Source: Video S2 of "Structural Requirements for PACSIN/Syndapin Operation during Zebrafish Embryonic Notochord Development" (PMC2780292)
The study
The authors solve the structure of the membrane-binding domain of Drosophila Syndapin, a protein linked to endocytosis and actin, and use antisense morpholinos and mRNA injection in zebrafish embryos to test what the related protein Pacsin3 does in the notochord.

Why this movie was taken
It is one of a set of time-lapse recordings of the dorsal midline in control and pacsin3 morpholino embryos. This embryo received 7.5 ng pacsin3 morpholino and 100 pg mRNA for mcRFP, a red fluorescent protein that marks cell membranes (shown in grey), at the one-cell stage. It is a live, dechorionated embryo, mounted dorsal side down. Single panel: one confocal optical section through the forming notochord and neighbouring cells, 20x objective, one image per minute for 60 min, from 90% epiboly (about 9.5 h post fertilization) to the one-somite stage (about 10.5 h). Playback is 10 frames/s. No clock, scale bar or axis labels are visible; orientation is not stated for the movie.

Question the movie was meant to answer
How do the shape, orientation and arrangement of cells in the forming notochord and next to it behave over this hour when Pacsin3 is knocked down?

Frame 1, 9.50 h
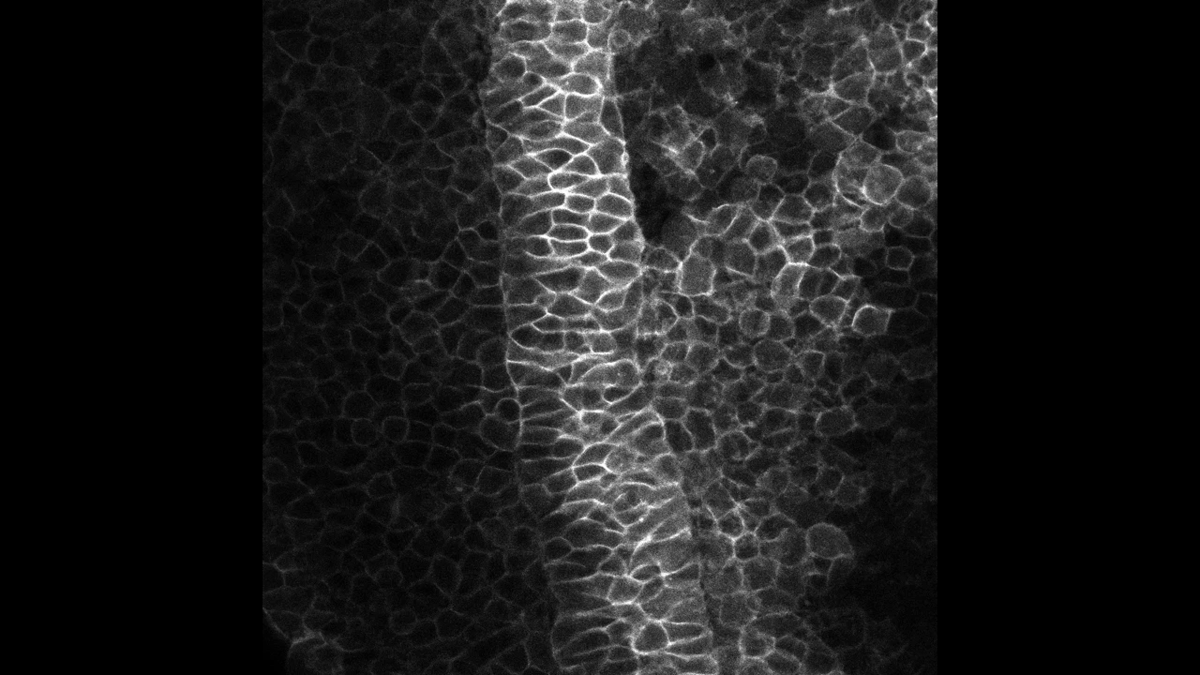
The axial mesoderm has already separated from its neighbours and is partway through becoming a notochord rod. Membrane mcRFP outlines a compact column of cells, roughly three to five abreast, with fairly smooth edges against the flanking tissue, most likely paraxial mesoderm. In normal zebrafish embryos, these cells polarize across the midline, elongate mediolaterally and crawl between one another. This intercalation narrows and lengthens the column, eventually giving a single-file stack of flattened cells. It depends on planar polarity signalling, actin-driven protrusions and continual remodelling of cell contacts. Pacsin3, an F-BAR protein that binds and bends membrane and links endocytosis to actin, could plausibly support that remodelling, so its knockdown tests whether the cells can still elongate, align and intercalate.

At this starting point, many axial cells are lens-shaped with their long axes across the column, so mediolateral polarity is at least partly established despite the morpholino. Others remain short and polygonal, and intercalation is incomplete. Flanking cells are rounder and show no shared orientation; on one side they leave a dark gap beside the notochord, either a real space or tissue outside this optical section. Without a control, one frame cannot distinguish a defect from normal immaturity.

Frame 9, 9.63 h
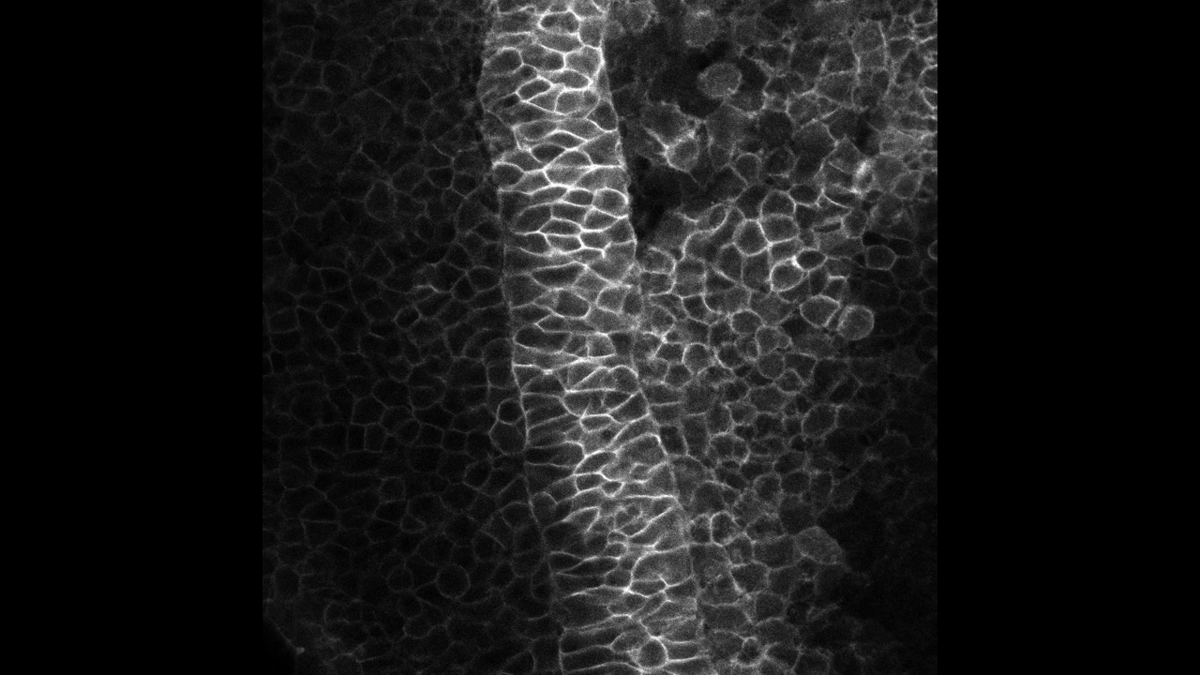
The axial mesoderm is converging and extending steadily under pacsin3 knockdown. The column narrows by about 5%, and by 6% at its wider end, while cells along the axis move apart by about 5%, so narrowing is converted into length rather than being only a change of focal depth. Most axial cells keep their long axes across the midline, so the mediolateral polarity seen earlier persists. Contacts between them shift only modestly, and the column is still several cells wide. This fits gradual intercalation, with cells wedging between neighbours as contacts shrink and regrow.

The flanking cells change faster. One angular cell at the lateral edge rounds into a nearly perfect circle within minutes, probably through the rise in cortical tension that precedes mitosis. A round cell in the loose tissue past the gap and another farther along the flank begin to lengthen at the end of the interval, as cells do in anaphase, but none has pinched yet. Neighbours change outline and packing without a shared axis, while the gap beside the notochord persists. Whether axial narrowing is slower than normal needs a control.

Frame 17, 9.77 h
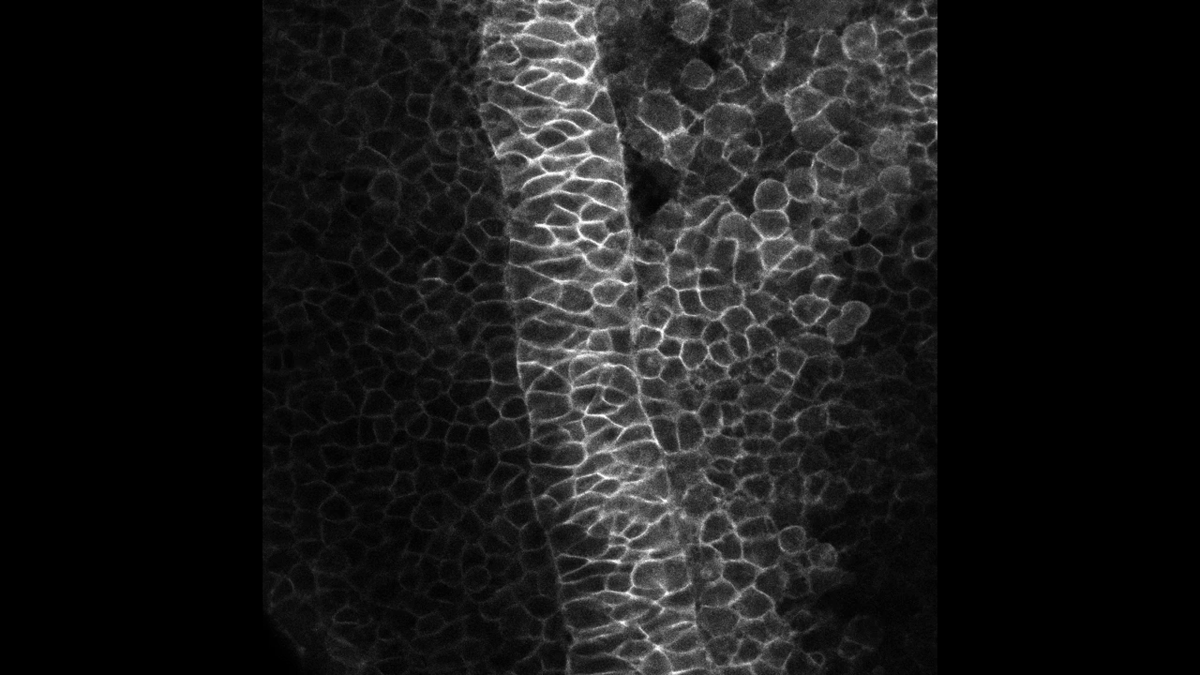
Cells beside the notochord are dividing, which confirms the earlier guess that rounding was preparation for mitosis. The round cell at the lateral edge of the flanking tissue stays nearly spherical for about seven minutes, then lengthens and pinches into a two-lobed pair. Two others cleave sooner, one in the loose tissue past the gap and one farther along the flank. This is presumably the actomyosin ring constricting each cell as new membrane is added. Cytokinesis therefore still proceeds in these cells under this knockdown, at least to visible separation. One early daughter has already become angular, probably as its cortex softens and it re-adheres to neighbours.

The axial cells show no clear division. They hold their mediolateral elongation and a smooth border, while the column narrows only by several percent. Individual contacts shift, consistent with slow intercalation, but it remains several cells wide. The gap persists with a sharper outline, so the flanking tissue has not closed against the notochord there.

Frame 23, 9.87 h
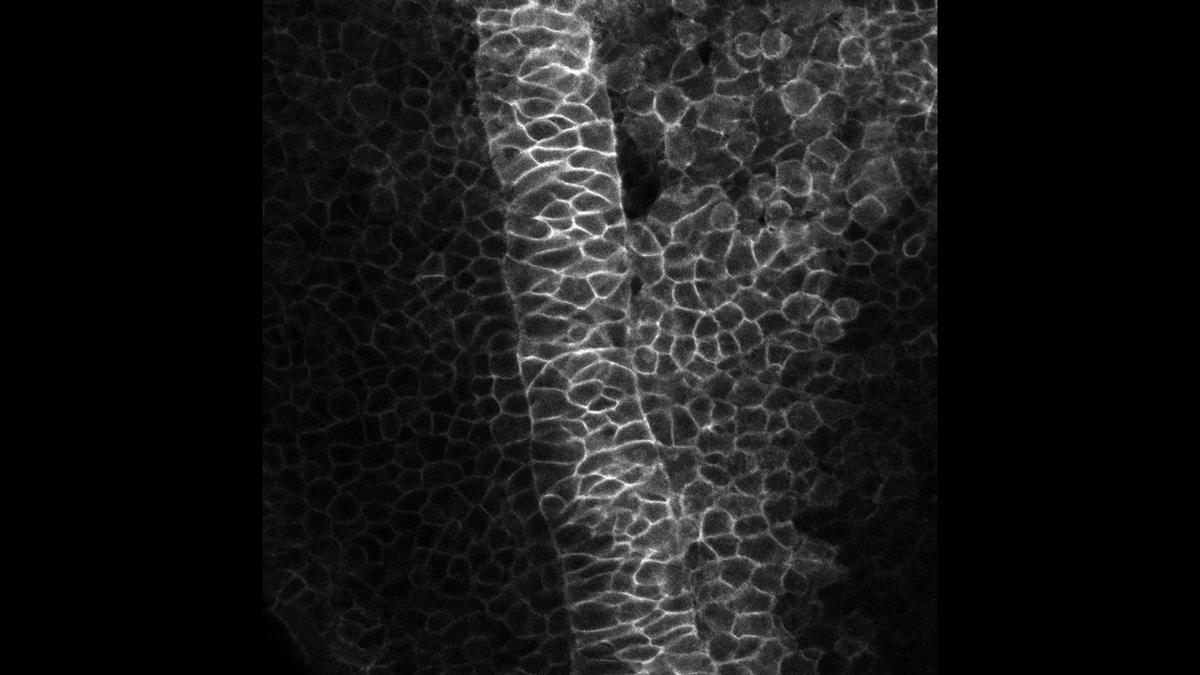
Division becomes frequent in the loose flanking mesoderm while the notochord column keeps converging. Beyond the gap, at least three round cells cleave: two pinch almost together in the first minutes, and a third stretches and becomes a pair in the last two. A cell next to the gap probably divides as well. The earlier two-lobed cell is now two distinct spheres, still rounded about six minutes later, so re-spreading is slower here than cleavage. These repeated, rapid cleavages strengthen the view that cytokinesis tolerates this knockdown. Nearby round cells that shrink in profile may simply be leaving the optical section.

The gap becomes slightly narrower but longer, with no clear loss of area, so the flank does not close it; it may be drawn out as the axis lengthens beside it. A small second gap opens farther along the same border, so contact there remains uneven.

The axial cells keep their mediolateral alignment and smooth boundary, and short, polygonal cells persist among the elongated ones. The column narrows by almost 3% in six minutes and lengthens by about 2%, close to its earlier pace, so intercalation is slow but continuous.

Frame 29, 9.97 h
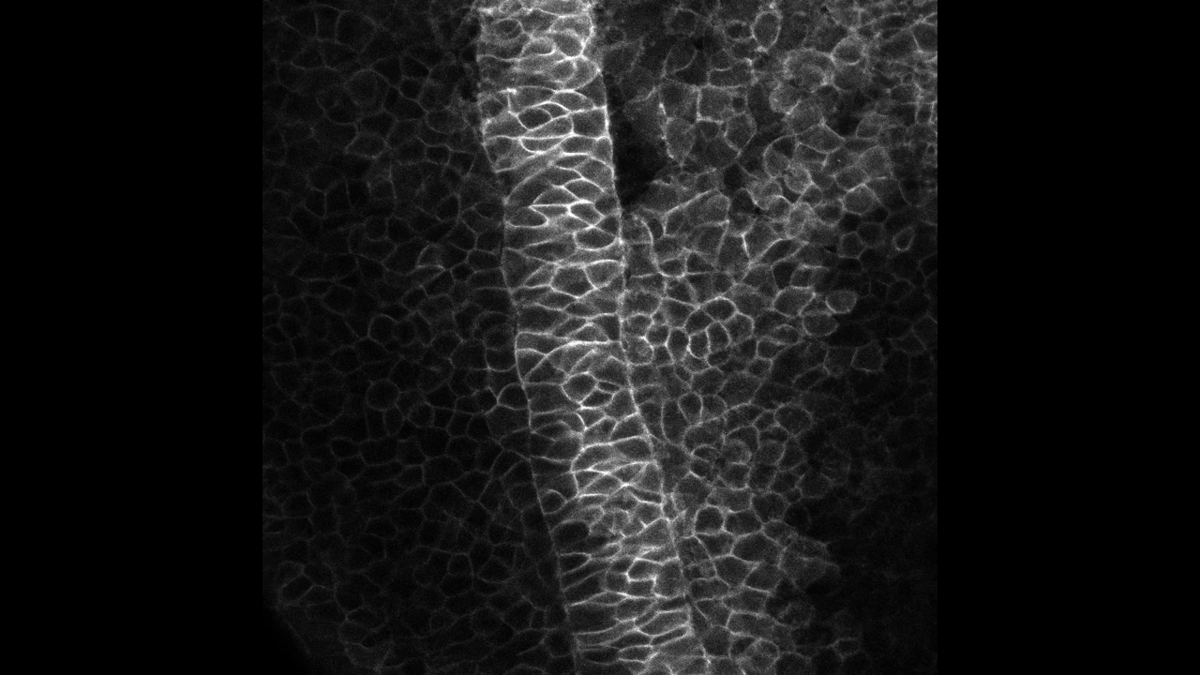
The flanking mesoderm keeps dividing while the notochord column continues its slow convergence. Beyond the gap, one cell becomes two-lobed within about a minute, and a large round cell elongates and separates into a pair by about three minutes. The spheres left by the earlier lateral division now flatten and become more angular, roughly 12 minutes after cleavage, probably as cortical tension falls and adhesion returns. These cells can therefore complete the shape cycle of mitosis under this knockdown. In the opposite flank, two cells become round, probably entering mitosis.

The small second gap has almost closed, but the main gap enlarges modestly and reaches farther along the notochord as neighbouring cells fade from the section, so part of its growth may be a focus change.

Axial cells keep their mediolateral alignment. A slender lens-shaped profile becomes distinct between neighbours near the broader end, possibly a cell wedging in or one rising into the section. The column narrows by nearly 3%, least at the level of the gap, and lengthens by a similar amount, as expected if many small exchanges of this kind add up. Short polygonal cells persist.

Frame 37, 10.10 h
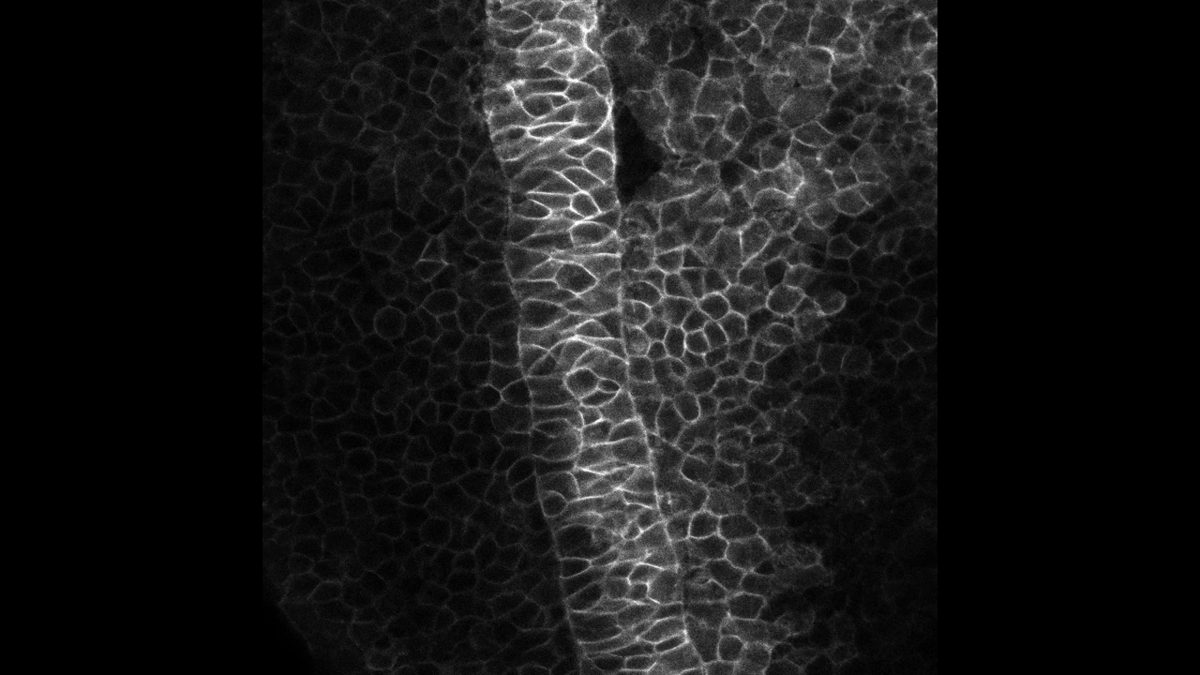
The axial mesoderm converges a little faster here, narrowing by about 4% overall: roughly 5% in the middle and at the wider end, but under 3% beside the gap. Its cells spread along the axis by a similar fraction, so the tissue is lengthening as it narrows. Axial cells still lie across the midline, and several show slender, tapered profiles packed between neighbours. This fits mediolateral intercalation through gradual contact exchange, although some profiles may simply have moved into the section. Farther along, a short polygonal axial cell becomes rounder beside a small lens-shaped neighbour. It does not divide, so early mitotic rounding is only one possibility.

The flanking mesoderm again borders the upper part of the gap, leaving a sharply outlined wedge of about the same area. The return of these cells supports the view that the earlier widening was at least partly a focus change. The notochord edge stays continuous and nearly straight along this space, so its boundary holds without a neighbour pressed against it.

In the opposite flank, the two rounded cells part ways: one lengthens and pinches in the last two minutes, while the other stays round. Cytokinesis under knockdown is therefore not confined to the loose tissue beyond the gap.

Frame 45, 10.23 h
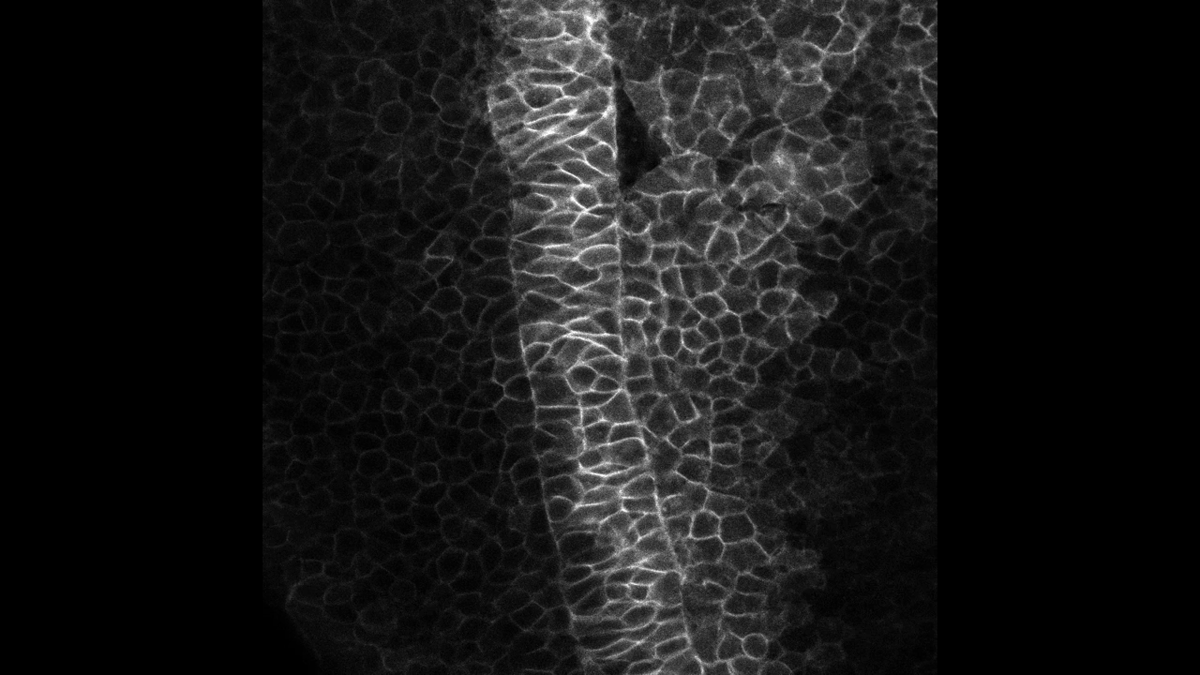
The axial mesoderm keeps rearranging and converging slowly under this knockdown, narrowing by nearly 3% overall and by about 4% in the middle of the visible column, with matching extension along the axis. A broad polygonal axial profile in the upper half shrinks and is replaced by slender profiles lying across the midline. It is probably a cell elongating or being displaced by wedging neighbours, though it could also be leaving the section. The axial cell that had rounded gains corners and a tapered side but stays broad, and it does not divide, which weakens the earlier idea of mitotic entry.

The border beside the gap remains straight, and the gap narrows and loses about a fifth of its area. Cells at its lower end draw up against the notochord, perhaps by restoring contact, while a slit extends along the edge above.

The flanking mesoderm remains proliferative on both sides. In the opposite flank, the earlier division leaves two rounded daughters, and the second round cell lengthens and becomes two-lobed before fading from the section, probably another cleavage. Beyond the gap, one cell appears to gain a new partition, consistent with cleavage. Another, at the far end of that flank, rounds and stays round for about six minutes, possibly preparing to divide.

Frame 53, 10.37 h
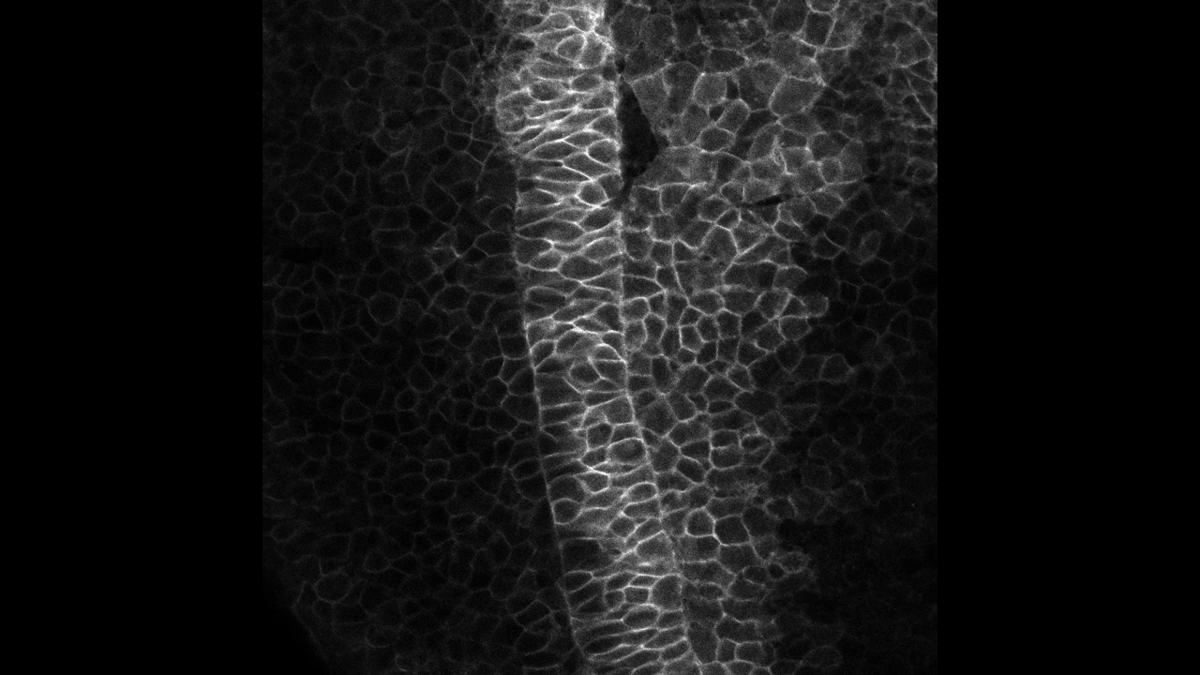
The axial mesoderm goes on converging at the same slow pace, narrowing by about 2–3% along its length, mainly because the border opposite the gap shifts inward. Slender, tapered profiles wedged between neighbours across the midline are now more common than before in both halves of the column, as expected if cells intercalate by exchanging contacts. Beside the gap, an axial cell keeps a broad face on the border. A stable border contact would be needed for boundary capture, but this cell had that contact earlier, so capture is not shown. In normal zebrafish, nearness to the notochord boundary does help orient axial cells across the midline (PMC5882663). Short polygonal cells persist among the slender ones, so order is still uneven.

The gap shrinks slightly. Beyond it, a polygonal flanking cell rounds abruptly about three minutes before the end of the interval and stays largely round, probably entering mitosis, while a small space opens beside it as its contacts change. At the far end of the flank, the cell that had stayed round becomes blocky without visible division, so rounding alone does not prove mitosis. A nearby slit comes and goes in extent, suggesting loose, changing adhesion or shifts through the section.

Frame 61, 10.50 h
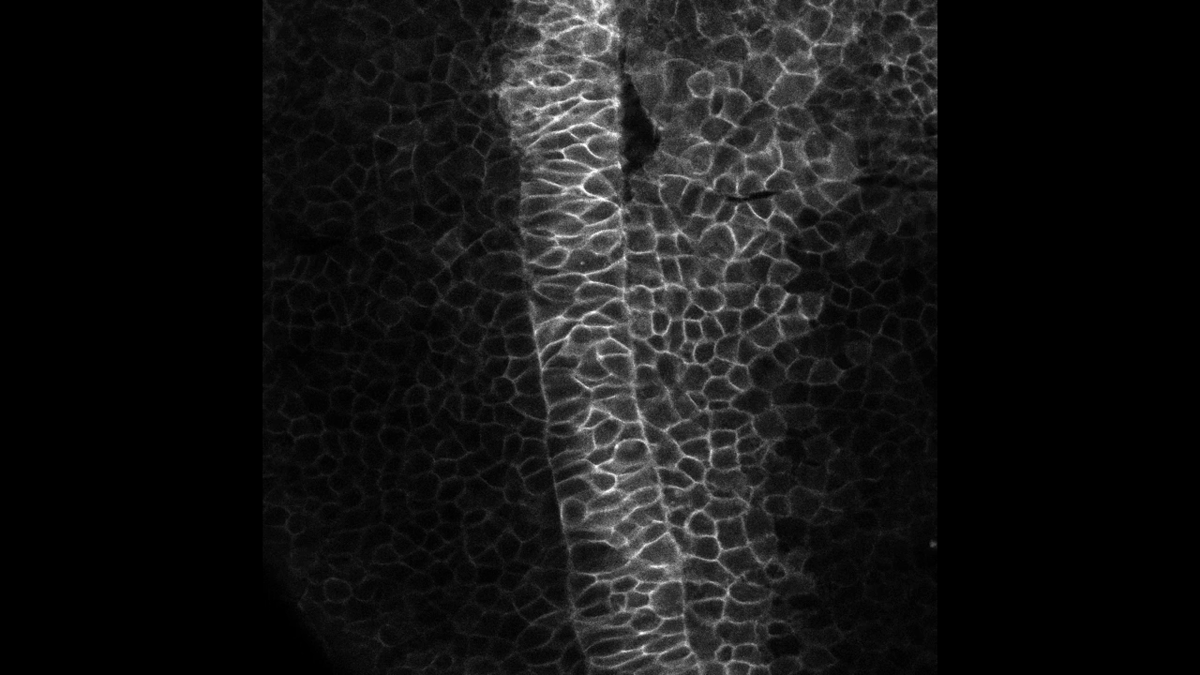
The axial mesoderm keeps converging slowly, narrowing by about 3% as the border opposite the gap again shifts inward, with a similar extension along the axis. Slender profiles remain wedged across the midline. Just below the earlier blunt-ended cell, a second axial cell changes over several minutes from a rounded profile into a teardrop. Its broad end faces inward and its narrowing corner points toward the border, with another cell partly between them. It may be working its way to the border, but a shift through the section could produce a similar outline, and capture at the boundary is not shown.

Beyond the gap, the flanking cell that rounded earlier stays round for about ten minutes in all, then appears as a smaller side-by-side pair in the last frame, so its rounding was mitotic. The gap shrinks only slightly.

By the one-somite stage, then, this knockdown embryo has retained mediolateral polarity, a continuous notochord border and steady, slow intercalation: the column is about a quarter narrower than at the start, and tissue along it has lengthened by a similar fraction. Short or rounded axial cells persist and the column is still several cells wide. Whether that reflects delayed intercalation needs the control.

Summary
The axial mesoderm builds the notochord by convergence and extension: cells polarize across the midline and intercalate, which normally narrows and lengthens the rod. In this pacsin3 morpholino embryo, mcRFP outlines a bounded column several cells wide, with many cells already lying across the midline at 9.50 h. By 10.50 h it has narrowed by about a quarter, steadily at roughly 2–5% per interval without a pause: about 28% in the middle and wider end but only 16% beside the gap. Extension follows the same gradient. Tissue along the axis lengthens by about 28% overall, near 33% in the lower half and 10% in the upper. Slender cells become commoner in both halves, while short or rounded cells persist. The flanking mesoderm rounds, divides and re-spreads on both sides, most often from 9.6 to 10.0 h beyond the gap and from 10.1 h in the opposite flank. Both flanks move toward the midline. A wedge-shaped gap is drawn out along the axis, then shrinks from about 10.1 h but never closes.

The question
Largely answered for this embryo. Under knockdown, axial cells stay mediolaterally oriented, and the column narrows and lengthens within smooth borders. The share of short axial profiles in the lower half falls from nearly half to under a third, and strongly elongated ones rise from under a tenth to about a fifth, which fits intercalation; but no single-file stack forms. The paper's control recording starts from a similar width and similar cell shapes. Over a matching number of frames its column narrows by about 37%, against 21% here, and stretches by about 39%, against 24%; its upper half ends with long cells in near single file, though its lower half remains mixed. Knockdown thus appears to slow intercalation rather than abolish polarity. This compares one embryo of each kind at axial levels that may not match, so several embryos and tracking through depth are still needed. Flanking cells become more compact without a strong shared axis.

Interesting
1. Flanking cells go from loose and rounded (9.50 h) to blocky, partly in rows (10.50 h), and both flanks shift toward the midline by roughly a quarter to a half of the column's starting width. This is probably paraxial convergence, perhaps with adaxial cell organization. Confidence in the convergence is fairly high, but low for the identity of the rows. Test with three-dimensional tracking and a myod reporter, with and without Hedgehog inhibition.

2. Clear cleavages occur in both flanks, but none is clear in the axial column. Axial cells may suppress division while intercalating; in the ascidian *Ciona*, notochord precursors are already postmitotic when they intercalate (PMC2966392). Confidence is low to moderate from one section. Test with phosphohistone H3 counts and a nuclear marker in controls and morphants.

3. The notochord border stays continuous beside the gap and becomes slightly straighter by 10.23 h. In normal zebrafish these borders straighten over time and are thought to be under tension (PMC5882663), so this border may carry its own tension despite the knockdown. The control also has gaps beside its notochord, so the gap itself is probably not a knockdown effect. I am confident of the continuity, but the cause is a guess. Test with laser cuts at the border, and laminin, fibronectin and myosin imaging.

